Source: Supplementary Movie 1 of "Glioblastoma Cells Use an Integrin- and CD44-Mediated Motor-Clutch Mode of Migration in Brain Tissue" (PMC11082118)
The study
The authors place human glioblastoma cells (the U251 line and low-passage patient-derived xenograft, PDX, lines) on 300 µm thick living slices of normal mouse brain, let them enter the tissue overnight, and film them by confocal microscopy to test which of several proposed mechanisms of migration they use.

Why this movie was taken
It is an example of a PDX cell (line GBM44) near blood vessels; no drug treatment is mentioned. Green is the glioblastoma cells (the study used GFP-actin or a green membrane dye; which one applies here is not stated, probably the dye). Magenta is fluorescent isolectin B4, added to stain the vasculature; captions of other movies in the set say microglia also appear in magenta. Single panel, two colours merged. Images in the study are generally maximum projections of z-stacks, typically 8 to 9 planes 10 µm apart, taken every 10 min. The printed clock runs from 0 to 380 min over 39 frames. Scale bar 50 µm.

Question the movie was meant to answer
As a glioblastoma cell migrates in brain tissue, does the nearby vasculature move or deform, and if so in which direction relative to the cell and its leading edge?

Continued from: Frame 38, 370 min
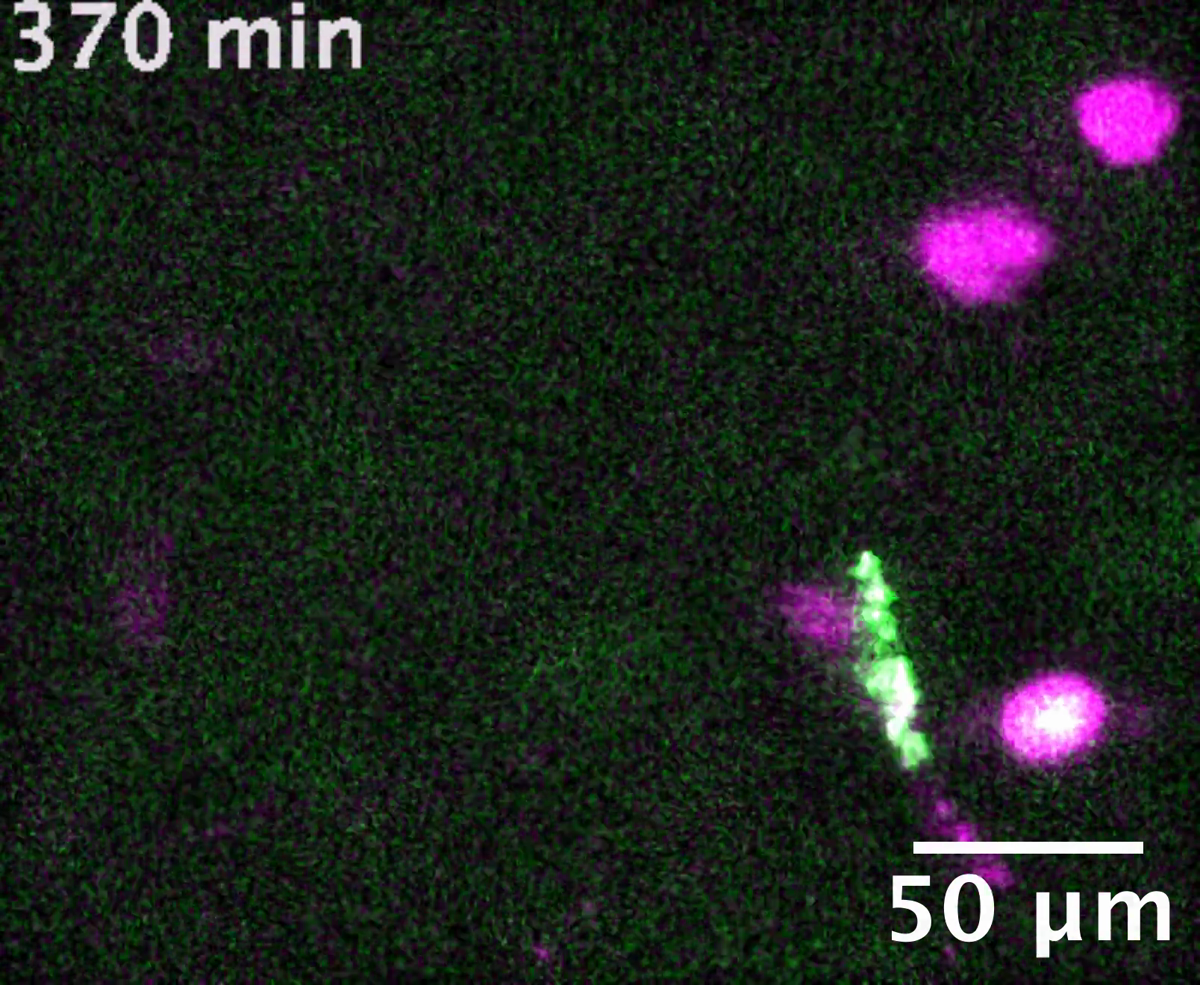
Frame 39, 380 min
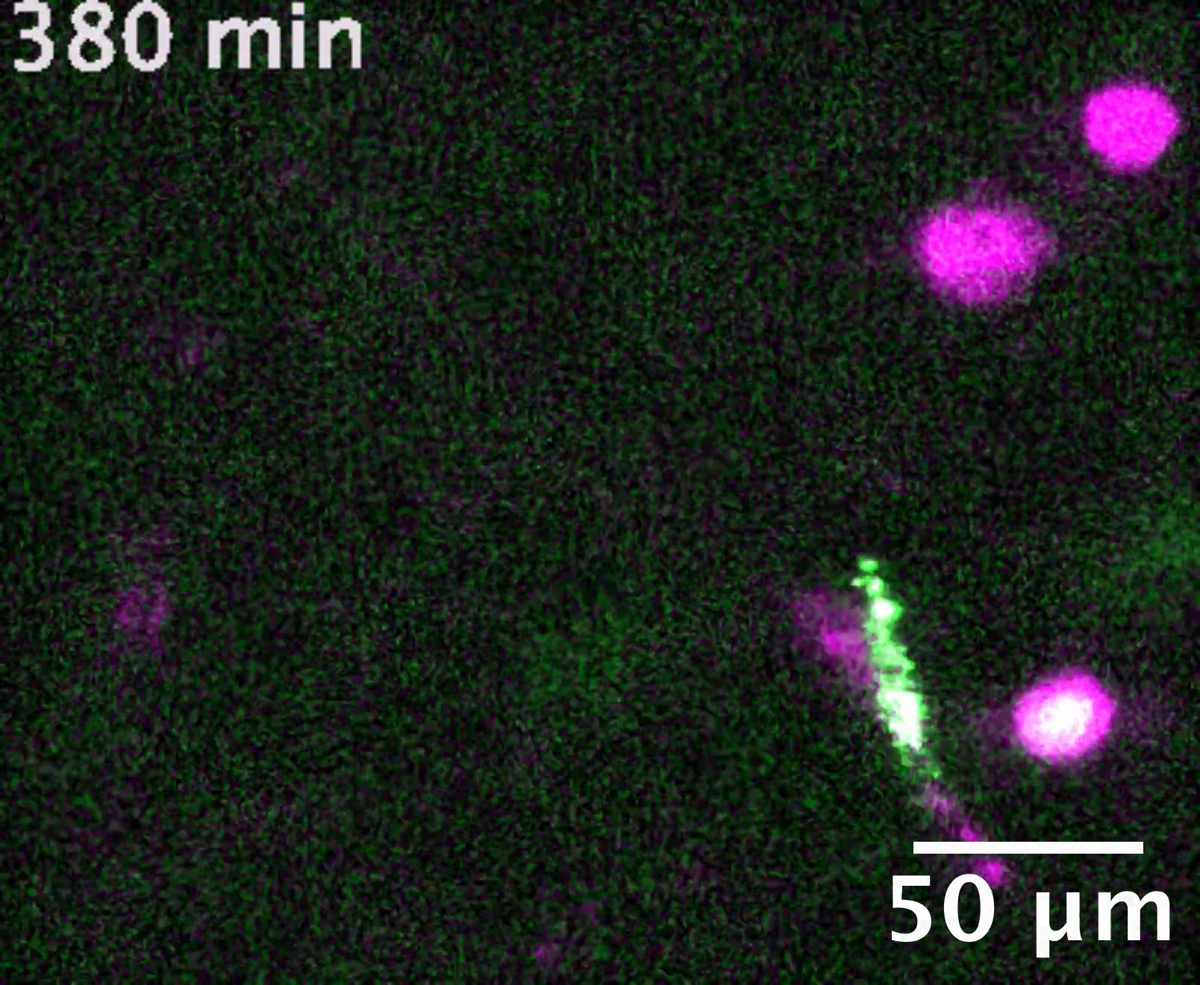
The granular cell slows sharply and extends its front into a tapered tip that meets the strand, probably while forming or testing adhesions there. The tip gains about 5 µm and nearly closes the gap, while the dense front mass moves up behind it. The rear advances only about 2 µm and thins into beads, so the cell lengthens slightly: protrusion now leads, with rear retraction perhaps still to come.

The strand's spots move 1 µm or less, so this interval shows neither pulling nor pushing. Contact without displacement ahead of the tip argues mildly against pushing. The nearby lower isolectin body shifts about 2 µm away from the cell, showing that local movement can exceed the strand's.

The isolectin mass beside the rear elongates and moves about 6 µm forward, more than the rear itself, so it is probably still tethered to the cell and my suggestion of loosening at 370 min is less secure. Overall, the early inward displacement supports traction most strongly, but later reversals and the uncertain cell identity keep this from being proof.

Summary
Invading glioblastoma cells must gain traction in crowded tissue, and a vessel without blood flow can report the force as it moves. One granular, tumour-labelled cell dominates here. From 0 to 150 min its body advances little while a thin isolectin-positive strand, probably a capillary, slides roughly 50 µm toward its front, in pulses; the side branch swings and folds. By 180 min the cell's tip touches the strand. From 170 to 250 min the strand nearly stops, slips back and is drawn in again, bunching into a thick stub at the front, while the cell moves in steps: front advance, then rear contraction. From 250 to 380 min the cell travels over 100 µm, much faster than before. The isolectin segment at its front is swept along with it, and a second strand ahead shifts toward it, away and slightly back. At 380 min the now slender cell nearly meets that strand. This sequence fits a motor-clutch, with adhesions gripping and actomyosin contracting, but neither is labelled. The isolectin overlap does not by itself point to microglia, since most tumour-labelled cells in the study's other movies show it too, though a microglia carrying tumour label is not excluded.

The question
Largely answered for the first 150 min: the nearby strand moves and deforms toward the leading edge, while the large isolectin bodies do not share its motion; frames 0 and 110 show this best. The rate, about 0.4 µm/min, matches vessel pulling by U251 cells in mouse brain slices (0.25 µm/min on average, one at 0.4), where pushing was rarer and slower (PMC6818150). The inward returns at 200–230 and 270–290 min agree. This favours pulling over pushing. Against a clear answer later on, parts of the strand move away at 180–200 min and the second strand at 320–330 min, and the near segment travels forward with the cell from 250 to 310 min. Recoil, bunching or carriage could explain these movements, but pushing is not excluded. The strand could also be a microglial process rather than a vessel, and depth is lost in projection.

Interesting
1. The cell's late path runs close to the strand's original line, and the second strand lies near that line's extension. They may be parts of one vessel, with its track guiding the cell after the near part collapsed into a compact mass. Confidence is low to moderate; laminin and CD31 staining with 3D reconstruction would test it.

2. The cell speeds up only after the strand stops yielding and contact is made, with its fastest advance about 70 min after contact. A stiffening or anchored substrate could convert retrograde pulling into forward movement, or the cell could simply have released its rear. Confidence is low; imaging actin flow and adhesions, laser-cutting the strand, and inhibiting myosin II would separate these.

3. The lower isolectin body lies beside tumour label at 0 min but covers it almost completely from 60–70 min; the label then shifts to the body's centre by about 210 min and stays there to the end as the body moves. This suggests microglial engulfment, perhaps of a dying tumour cell, though stacking in depth is possible, as the upper body's passing overlaps show. Confidence is moderate; finer z-sections with Iba1, a human nuclear marker and a lysosomal dye would test it.

